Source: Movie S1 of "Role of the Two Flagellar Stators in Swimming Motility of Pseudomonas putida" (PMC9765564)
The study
The authors delete one or both of the stators (MotAB and MotCD) that power the flagellar motor of the soil bacterium Pseudomonas putida, which carries several flagella at one cell pole, and examine swimming in fluids of different viscosity and in semisolid agar, a porous network filled with fluid.

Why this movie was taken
It sets the two environments side by side. The panels carry no labels; going by the caption order, the left (lighter) is probably liquid and the right (darker) semisolid agar. The strain is not stated, but is probably the wild type (KT2440 FliC S267C). The images look like phase contrast, with no fluorescent marker; in-focus cells appear as small dark rods. The paper's phase-contrast recordings for single-cell motility used a 20x objective, 20 frames per second, 30 µm above the bottom surface, but these settings, the agar concentration and the scale are not confirmed for this file. No clock or scale bar is visible.

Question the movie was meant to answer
How does the movement of single cells compare between open liquid and semisolid agar?

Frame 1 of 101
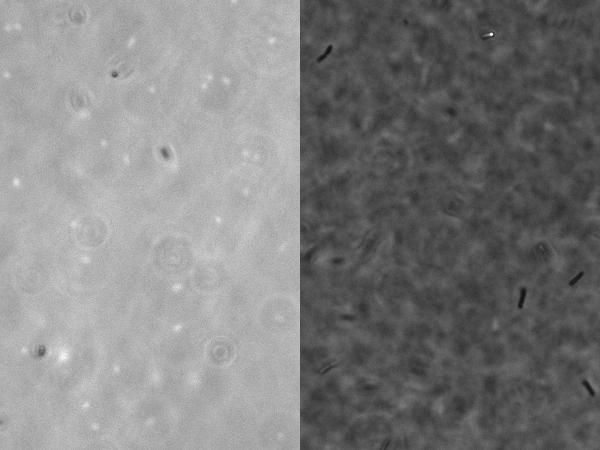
Pseudomonas putida swims with a tuft of several helical flagella at one pole. Each filament is turned by a rotary motor, in which stator units anchored around the rotor pass ions, in pseudomonads probably protons, and convert that flow into torque. P. putida has two stator types, MotAB and MotCD, and the study asks what each contributes. From other work, the tuft can push the cell, pull it, or wrap around the body and drive it like a screw, and switches in motor rotation produce reversals and turns. Liquid opposes the cell mainly with viscous drag, so runs should be long and smooth. Agar adds a mesh of polymer, where a cell should run through open pores, lodge in dead ends, and need a change in rotation to back out.

At this moment the presumed liquid holds cells spread through its depth: only a few bodies are near focus, and most appear as blurred spots or rings. In the presumed agar, several sharply defined rods lie lengthwise in the focal plane, pointing in different directions, with others out of focus amid a mottled background that is probably the gel. A single frame cannot tell swimming cells from trapped or non-motile ones, and flagella are not resolved, so later displacement must decide.

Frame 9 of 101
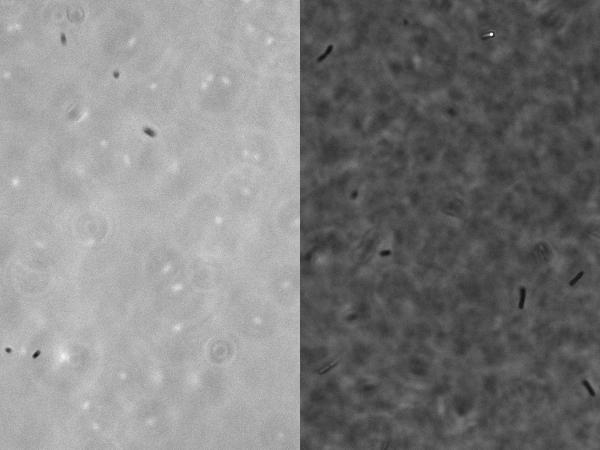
Several cells in the presumed liquid are swimming under flagellar thrust. One well-focused rod advances steadily while its body axis turns, tracing a shallow curve without a stop or reversal. Two others travel in opposite directions, one coming into focus as it goes. Opposed paths rule out a common flow, and steady progress over a few frames argues against Brownian drift. The curve may come from uneven thrust, rotational diffusion or a nearby surface. One nearly end-on cell hardly moves, so not every cell here is swimming.

In the presumed agar, the four sharp rods keep their places; one at most wobbles slightly. They could be lodged in pores, attached to a surface or non-motile, because stillness does not show whether a motor is turning. Two smaller-looking cells come into focus and move along different paths between them, so the gel seems to leave channels open to swimmers. Neither visibly backs out of a trap yet, and without a confirmed scale their speeds cannot be compared with those in liquid.

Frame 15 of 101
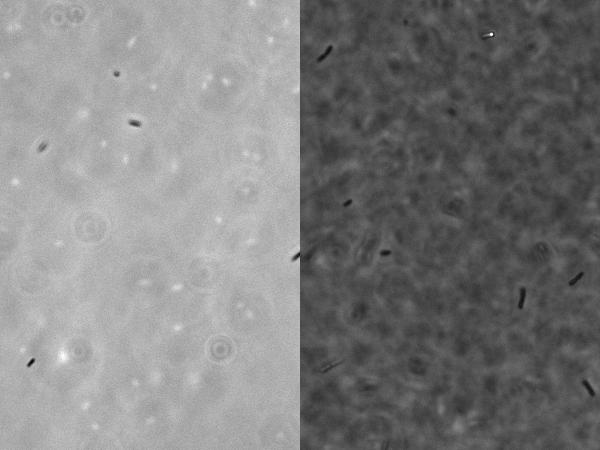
The swimmers in the presumed liquid keep running under steady thrust, while one in the presumed agar runs and then stalls. In liquid, the curving rod continues to turn its axis gradually, and a second cell covers more distance as it comes into focus. Another advances more slowly, and one blurs into a ring as its path carries it out of the focal plane. None visibly reverses, and the spread in speed may reflect differences in thrust or in how much of each path lies in depth.

In the agar, a small rod advances for the first few frames, slows and then stays put, with more of its length lying in the focal plane. It has probably met polymer at a narrow pore, where thrust no longer becomes displacement; a motor pause or a turn into depth could look similar. A nearby small rod holds still throughout, whereas a blurred cell below it shifts and defocuses. The four sharp rods remain fixed, and no backing out is visible yet.

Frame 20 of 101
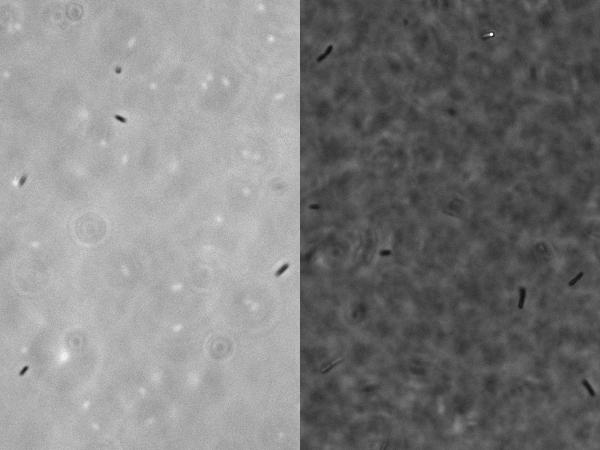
One small rod in the presumed agar is free again. Both small rods were stationary at the end of the last interval; now one swims several body lengths, slowly at first, fastest midway and slower at the end, while the other stays put. A stall in the gel can therefore be temporary. As it goes, the mobile cell's body axis tilts back and forth, which probably reflects contact with polymer and steering through a crooked pore, although body wobble from the turning flagella could contribute. Its exit heading differs by only some tens of degrees from the heading on which it arrived, so it more likely pushed on through the pore than backed out; its flagella are not resolved. The four sharp rods remain fixed.

In the presumed liquid, swimmers keep making steady, uninterrupted progress at different speeds, and the curving rod is still bending its path. A defocused cell travels against the general heading of the focused ones, which again argues against bulk flow. The nearly end-on cell still barely moves.

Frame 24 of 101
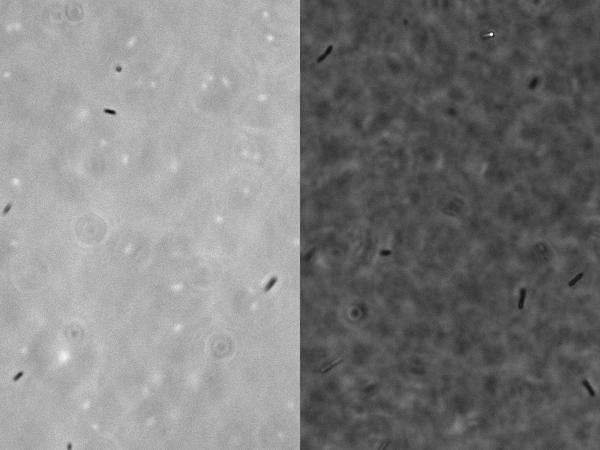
The gel's freed swimmer keeps going, so its slowing at the end of the last interval was not a new stall: it leaves the field within two frames. The other small rod and the four sharp rods do not move, so free and arrested cells still coexist in the presumed agar. Two further cells change mainly in depth. One sharpens while shifting about a body length sideways, and another defocuses into a ring almost in place. The pores therefore probably let cells climb or sink, and sideways displacement alone underestimates their swimming.

In the presumed liquid, the focused rods travel along their long axes, as expected for thrust from a polar flagellar tuft, though pushing and pulling look alike here. Over the same frames, the fastest covers about two body lengths and the slowest less than one. The curving rod's body axis keeps turning, and no swimmer visibly stops or reverses.

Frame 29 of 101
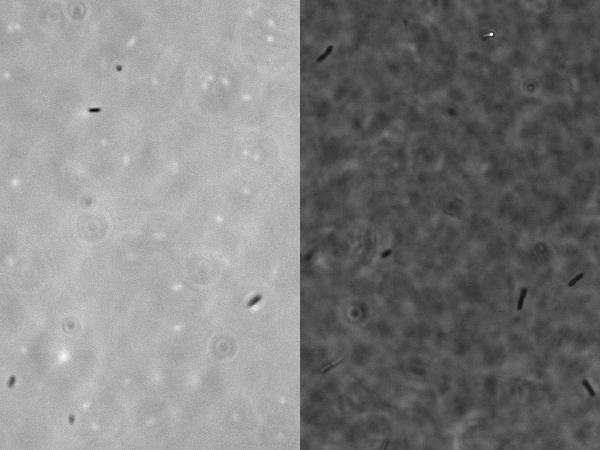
The presumed agar is now loosening its hold on two small cells, though neither has escaped far sideways. The small rod that stayed behind keeps its place for most of the interval, then its body swings by a few tens of degrees in the last frame. It is therefore probably confined in a pore rather than glued along its length. Flagellar torque could be turning it, perhaps after a change in rotation, but Brownian pivoting remains possible. At the same step, another small cell abruptly changes from a dark body to a ring almost in place, so it has probably darted or tipped in depth. The four sharp rods remain fixed.

In the presumed liquid, most swimmers keep up their thrust. Two focused rods each advance more than a body length while their axes turn smoothly, one cell near the field's edge travels farther on an almost opposite heading, and another emerges into focus as it swims. The slowest rod is the exception: it covers less than a body length, then its axis tilts by about 25 degrees and it comes to a stop in the last two frames, so its motors may have paused.

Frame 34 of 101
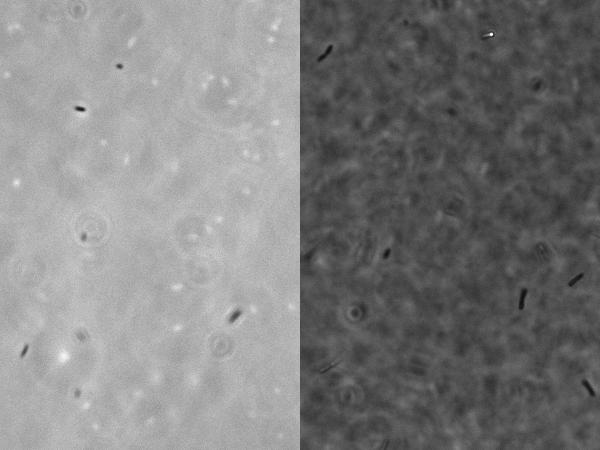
The presumed agar lets its small cells move without letting them go. The small rod that began to swing has pivoted further, by a few tens of degrees, until it stands more upright, yet its centre has barely shifted. This turning over several frames fits a body rotating inside a pore, driven by flagellar torque or Brownian motion. The ringed cell, probably the one that tipped or darted in depth, drifts less than a body length and alternates between ring and dark body, so it too seems confined. My earlier "loosening its hold" was therefore too strong: neither has escaped. The four sharp rods remain fixed.

In the presumed liquid, two swimmers reverse. The slow rod that had just stopped sets off on a nearly opposite heading without turning end for end, covering two to three body lengths at over three times its earlier speed. A blurred, slow cell nearby stops at about frame 31, then leaves almost the way it came, also faster. A switch in motor rotation is the likely cause of both: in other work P. putida reverses this way, can change between two speeds as it does so, and swims more slowly with its tuft wrapped around the body (PMC5711944). Other rods advance one to two lengths or more on their own headings, so a flow pulse cannot explain it.

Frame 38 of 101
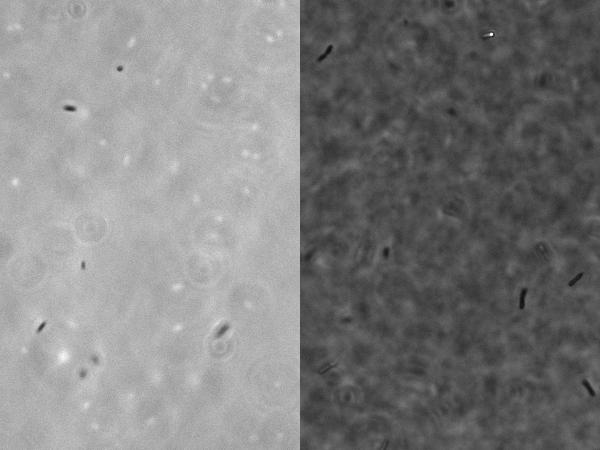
The gel's confined cells still differ in what they can do. In the presumed agar, the small pivoting rod rocks back and forth about an almost fixed centre instead of turning steadily one way. That fits a body held in a pore with some angular freedom, whether flagellar torque or Brownian motion moves it. The nearby ringed cell holds still for two frames, then abruptly loses its ring; a faint dark body less than a body length away is probably the same cell after a jump in depth or a tilt, so escape is not shown. Another cell fades from focus, and the four sharp rods remain fixed.

In the presumed liquid, focused rods keep converting thrust into smooth travel, from about one body length to three or more for a cell that sharpens as it swims. One rod's axis swings steadily along its curved path, and two blurred cells converge from opposite directions. The nearly end-on cell is round again and hardly displaced, so its earlier tilt did not start a run.

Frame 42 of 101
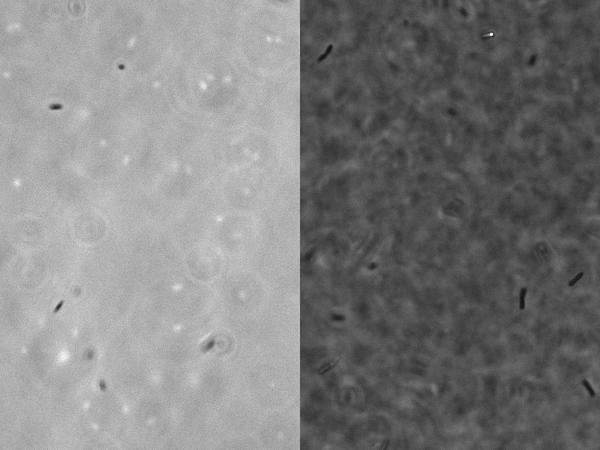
The presumed agar now releases the small pivoting rod. Its body first tilts with little displacement, then its centre moves between one and two body lengths, mostly in the last two frames. Rocking inside the pore may have brought it into line with an opening, after which thrust could become travel. It heads back toward the side from which it swam in, roughly 140 degrees from its arrival heading, so motor reversal is a good candidate, although the pivoting alone could have turned it; so short a move does not yet show full escape. Another cell swims into focus higher in the gel over about two frames, then nearly stops, a start-and-stop pattern that fits a run between obstructions. A third sharpens with a short shift and then holds its place. The four sharp rods remain fixed.

In the presumed liquid, the two converging blurred cells pass close together and continue in opposite directions without visible slowing, one sharpening as it goes. Focused rods keep running, covering about one to two body lengths, while a smaller one fades as it swims out of focus. The nearly end-on cell hardly moves.

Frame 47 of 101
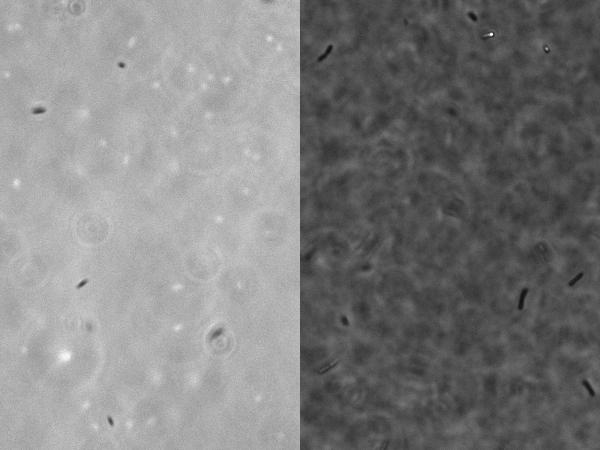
Another swimmer in the presumed liquid now appears to reverse, as two did before it. A slightly blurred rod beside a nearly stationary ringed cell travels a fraction of its length along its axis for about two frames. Its axis swings briefly, then it heads back almost the opposite way, faster, for about a body length. A switch in motor rotation, changing the tuft between pushing and pulling or a wrapped state, is the likely cause; a turn in depth or contact with the ringed cell cannot be excluded. Other swimmers keep running: one covers about two body lengths as its axis turns smoothly.

In the presumed agar, the last note's "release" led to no run: neither small cell low in the gel travels a full body length. One briefly becomes a ring, then reappears with its axis turned steeply, probably tumbling within its pore. Higher up, another shifts in short steps and tips or moves out of focus. The four sharp rods keep their places, one wobbling slightly.

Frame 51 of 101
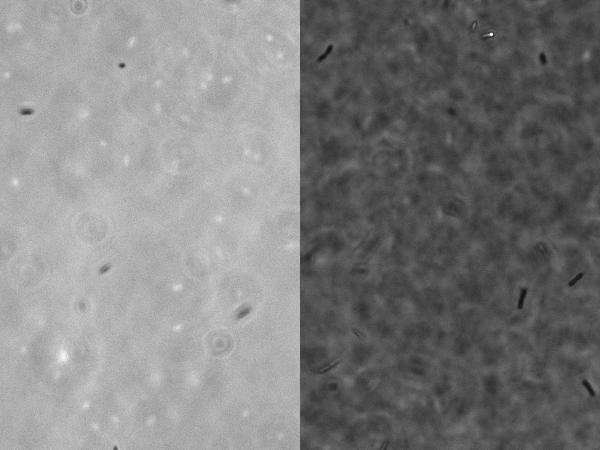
The apparent reversal in the presumed liquid has become a sustained run. The rod leaves the ringed cell behind, covering about two body lengths along its axis in steady steps, while the ringed cell stays put. That argues against a lasting attachment between them and favours a switch in motor rotation, although a brief contact could still have triggered the turn. Other swimmers keep running: one covers about two body lengths as it blurs in depth, another leaves the field, and a slower one advances about one.

In the presumed agar, one small cell low in the gel creeps along its axis, then moves fastest in the last frame as it defocuses. Its total is a little over one body length, so it may be slipping through an opening into another depth. Higher up, one cell loses its dark body and another regains it, each shifting about a body length or less, probably tilting or changing depth. The four sharp rods remain fixed.

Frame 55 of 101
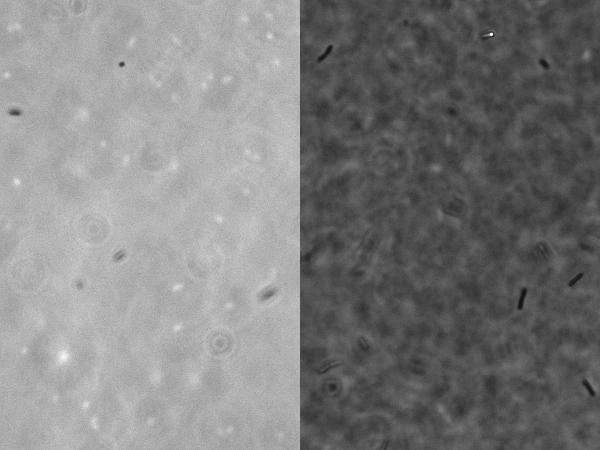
Motility in the presumed agar again comes in short steps that end in arrest. The small cell that had been creeping low in the gel, probably the same one, moves less than a body length further in one frame while blurring, then holds its new place. It has probably slipped to another depth and met polymer again, so its possible opening gave no sustained run. Another small cell just below abruptly becomes a dark-centred ring almost in place, which fits tipping on end or a small jump in depth. Higher up, a short rod keeps its place until its axis swings by tens of degrees late in the interval, as a cell with angular freedom in a pore would, while a faint neighbour fades out of focus. The four sharp rods remain fixed.

In the presumed liquid, the cell that appeared to reverse keeps running for about one and a half more body lengths, showing that its thrust recovered fully. Another rod runs roughly parallel to it, and a third swims the opposite way more slowly.

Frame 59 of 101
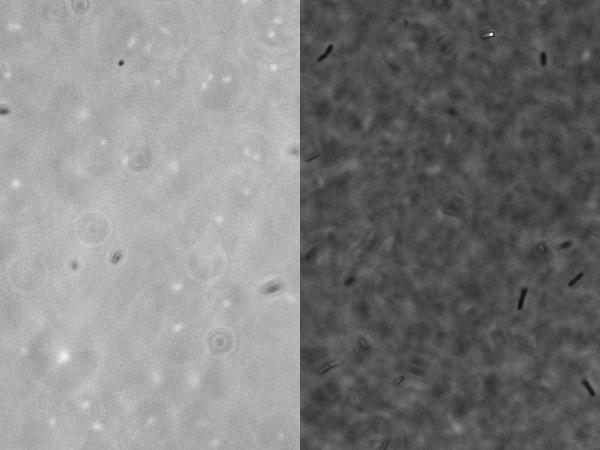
At least one swimmer in the presumed liquid now appears to switch direction. The rod that probably reversed earlier runs about two-thirds of a body length along its axis, stalls, then backs up a fraction of that as its axis swings. This second stop-and-return, far from the ringed cell, strengthens motor switching over contact as the cause, though the backward leg is still short. Its parallel neighbour makes a smaller out-and-back move and also turns. A blurred cell meanwhile progresses steadily on another heading and the ringed cell stays put, so bulk flow is an unlikely explanation.

In the presumed agar, the short rod high in the gel swings further upright, then holds its angle, as if pivoting until polymer stops it. Lower down, one cell sharpens while moving about a body length, and others emerge into focus with short moves. The dark-centred ring abruptly vanishes, probably by a jump in depth. The four sharp rods remain fixed.

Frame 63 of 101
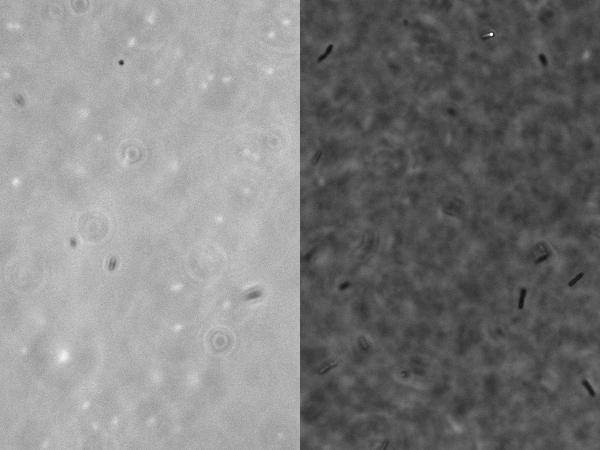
A gap in the gel now lets one cell run steadily. In the presumed agar, a short rod low in the gel covers about two body lengths along its axis in even steps. It reaches the position of a ringed cell, which keeps its place, so the two probably lie at different depths. The motor's thrust can evidently become smooth travel wherever polymer leaves room. Nearby confinement persists: another small rod shifts less than a body length while rocking, then stops, and two more pivot or tip almost in place. The short rod higher up rocks past upright and leans the other way, so polymer had not stopped its pivoting as I suggested. The four sharp rods remain fixed.

In the presumed liquid, the two neighbours that turned back hold their new headings. The larger covers a little over one body length along its tilted axis, while the other creeps roughly half a length as its axis keeps swinging, far more slowly than it arrived. A third, smaller cell, which never turned back, runs straight past the slow one for about two lengths. The larger cell's continued return favours motor switching over Brownian jitter; the slow one remains ambiguous.

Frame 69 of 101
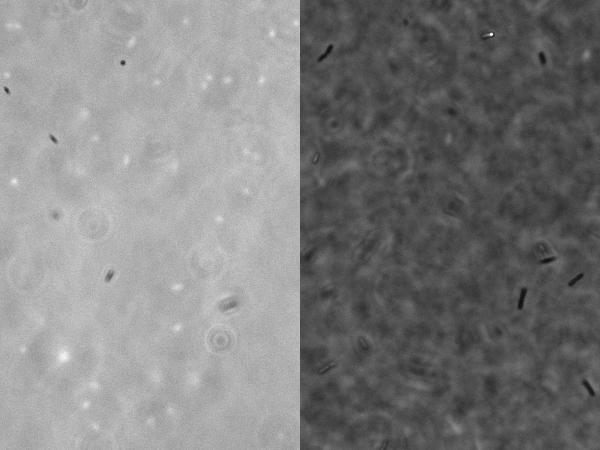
The gel runner now backs up. In the presumed agar, the rod at the ringed cell advances almost one further body length by frame 65, blurs at frame 66 as its axis tilts by tens of degrees, then moves back toward the ringed cell for about a body length, rocking as it goes. Its axis never swings far enough for an end-for-end turn, so it probably met polymer and reversed its motors, as P. putida often does to free itself in agar (PMC12205082); its flagella are not resolved. Elsewhere, a small rod pivots nearly in place, then abruptly leaves focus around frame 67, leaving a faint body less than two lengths away, probably after slipping to another depth. The four sharp rods remain fixed.

In the presumed liquid, one swimmer covers more than four body lengths in even steps as it sharpens, and another follows on a similar heading. The smaller cell that passed the slow rod now bends its path and fades in depth. The slow rod, ambiguous before, advances about one body length in a consistent direction, so it is probably swimming slowly after its turn.

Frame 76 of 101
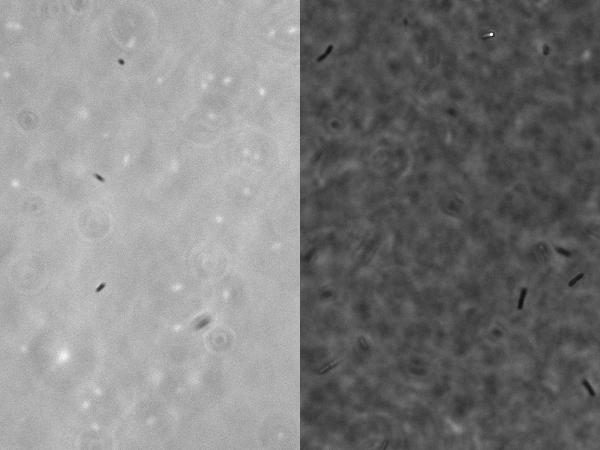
The rod backing up in the gel moves on, but only to the next stopping point. In the presumed agar, it creeps past the ringed cell until about frame 71, moves roughly one further body length by frame 73, then stays while its axis tilts, ending tens of degrees from its starting angle. It has returned toward the side from which it came and probably met polymer again, so the likely reversal freed it only to be caught once more. The short rod higher up swings rapidly from frame 74, foreshortens and shifts about half a length, so it is probably tipping within its pore. Far from it, another cell holds its place as a ring whose contrast rises and falls, probably a body on end shifting slightly in depth. The four sharp rods remain fixed.

In the presumed liquid, the fastest rod covers about five body lengths in even steps as its path gently curves. Its follower swims out of focus, while the slow rod sharpens and advances about one length, confirming slow but directed swimming. The nearly end-on cell tilts slightly without starting a run.

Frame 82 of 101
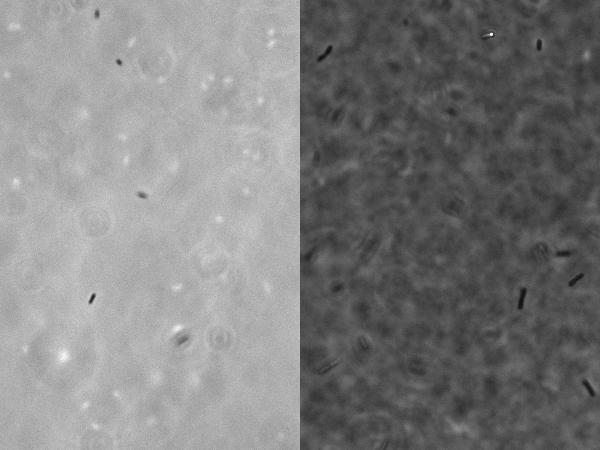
The gel lets a confined cell turn fully in three dimensions without letting it run. In the presumed agar, the short rod high in the field shrinks to a bright spot at frame 77, as if end-on, then lies lengthwise in focus by frame 79 and largely holds there, having moved less than a body length. This supports the earlier tipping interpretation. If the unconfirmed 20 frames per second applies, so large a turn in about 0.1 s is faster than Brownian rotation would usually manage, so flagellar torque is the likelier driver. The former runner beside the ringed cell keeps its place while its axis swings back by roughly 40 degrees. Lower down, a small cell that had stopped after slipping to another depth begins to creep back along the line it moved out on, about a body length so far. The four sharp rods remain fixed.

In the presumed liquid, the fastest focused rod covers about four body lengths in fairly even steps, while its path flattens and it blurs slightly. The slow rod advances about one length as its axis turns, and another cell enters the field. None reverses.

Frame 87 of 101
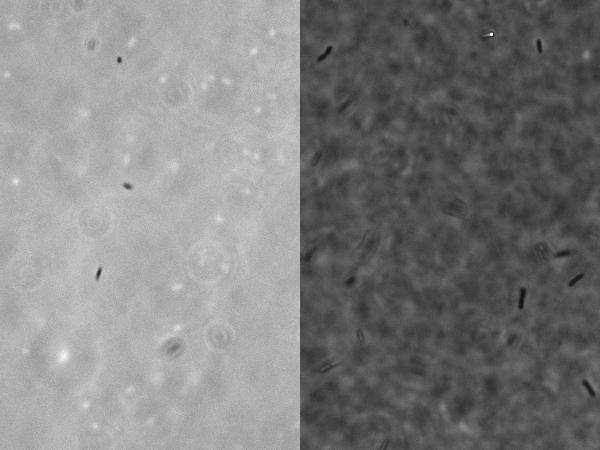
Two swimmers in the presumed liquid change direction at nearly the same time, around frame 83. One focused rod makes a short leg along its axis, then heads back almost the opposite way for about one and a half body lengths, slower than it came. Another nearly stands still, with at most a slight backward shift, then accelerates along its axis for about two. Motor switching is the likely cause. Since other cells, including a strongly defocused one, keep steady and different headings, a flow pulse is unlikely and the shared timing is probably chance. Runs in liquid are evidently interrupted too, but these cells regain travel within a frame or two.

In the presumed agar, motion stays short. The small cell creeping back along its outward line sharpens and quickens from about frame 84, gaining another body length with its axis still along the path. It shows no end-for-end turn, so motor reversal is the likely cause. Another cell advances less and a third fades in place. The rod beside the ringed cell and the short rod higher up only tilt slightly. The four sharp rods remain fixed.

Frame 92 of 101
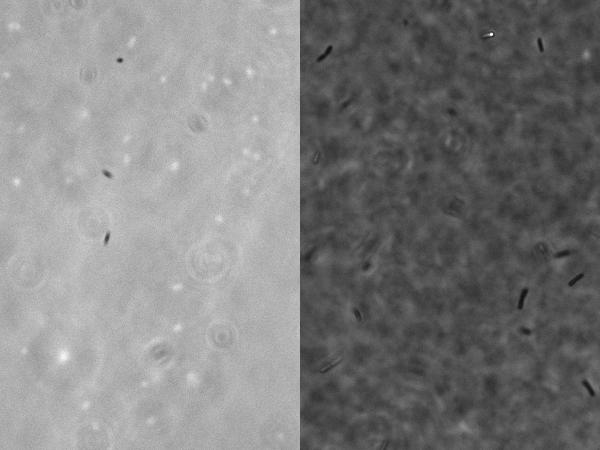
The two swimmers in the presumed liquid that changed direction earlier are now in sustained runs, but at changed speeds. One covers nearly three body lengths in even steps, over three times its pace before it turned. The other covers about two, at a little over half its earlier pace, as its path and axis bend gradually. Such a change of speed at a reversal is known from P. putida in liquid and could reflect a change between a wrapped tuft and a pushing or pulling one (PMC5711944). The faster rod's body tilts a little and tilts back while its progress stays steady, probably wobble from the turning tuft. Two blurred cells keep different, nearly opposite headings.

In the presumed agar, three small cells low in the gel move about one and a half to two body lengths. One stops by about frame 90 with its axis swung widely, as if polymer had turned and then caught it. A second sharpens as it leaves the place it had long held. The third fades and re-emerges while continuing back along its own outward path, so one channel probably guides it both ways. Higher up, a small dark cell holds its place. The rod beside the ringed cell and the four sharp rods stay put.

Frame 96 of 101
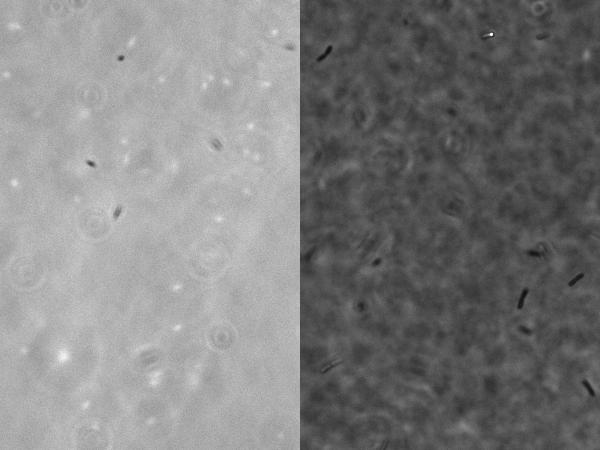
A second reversal probably takes the shuttling rod in the presumed agar out of its stopping place. The rod beside the ringed cell, held there since about frame 73, moves slowly until about frame 94, then faster, about two body lengths along its axis, back across the ringed cell's position with only a modest tilt. It had backed into this place from the opposite direction; leaving again without an end-for-end turn favours another switch in motor rotation, though its flagella are unseen. The small cell retracing its outward path gains about one more length. The short rod higher up swings from nearly upright to nearly horizontal within four frames and blurs, shifting less than a body length. Lower down, a small cell tips end-on, then lengthwise, then roundish almost in place. The four sharp rods remain fixed.

In the presumed liquid, the two focused rods keep running for about one and a half and two body lengths, the faster one blurring. A third cell sharpens on a nearly opposite heading. None visibly reverses.

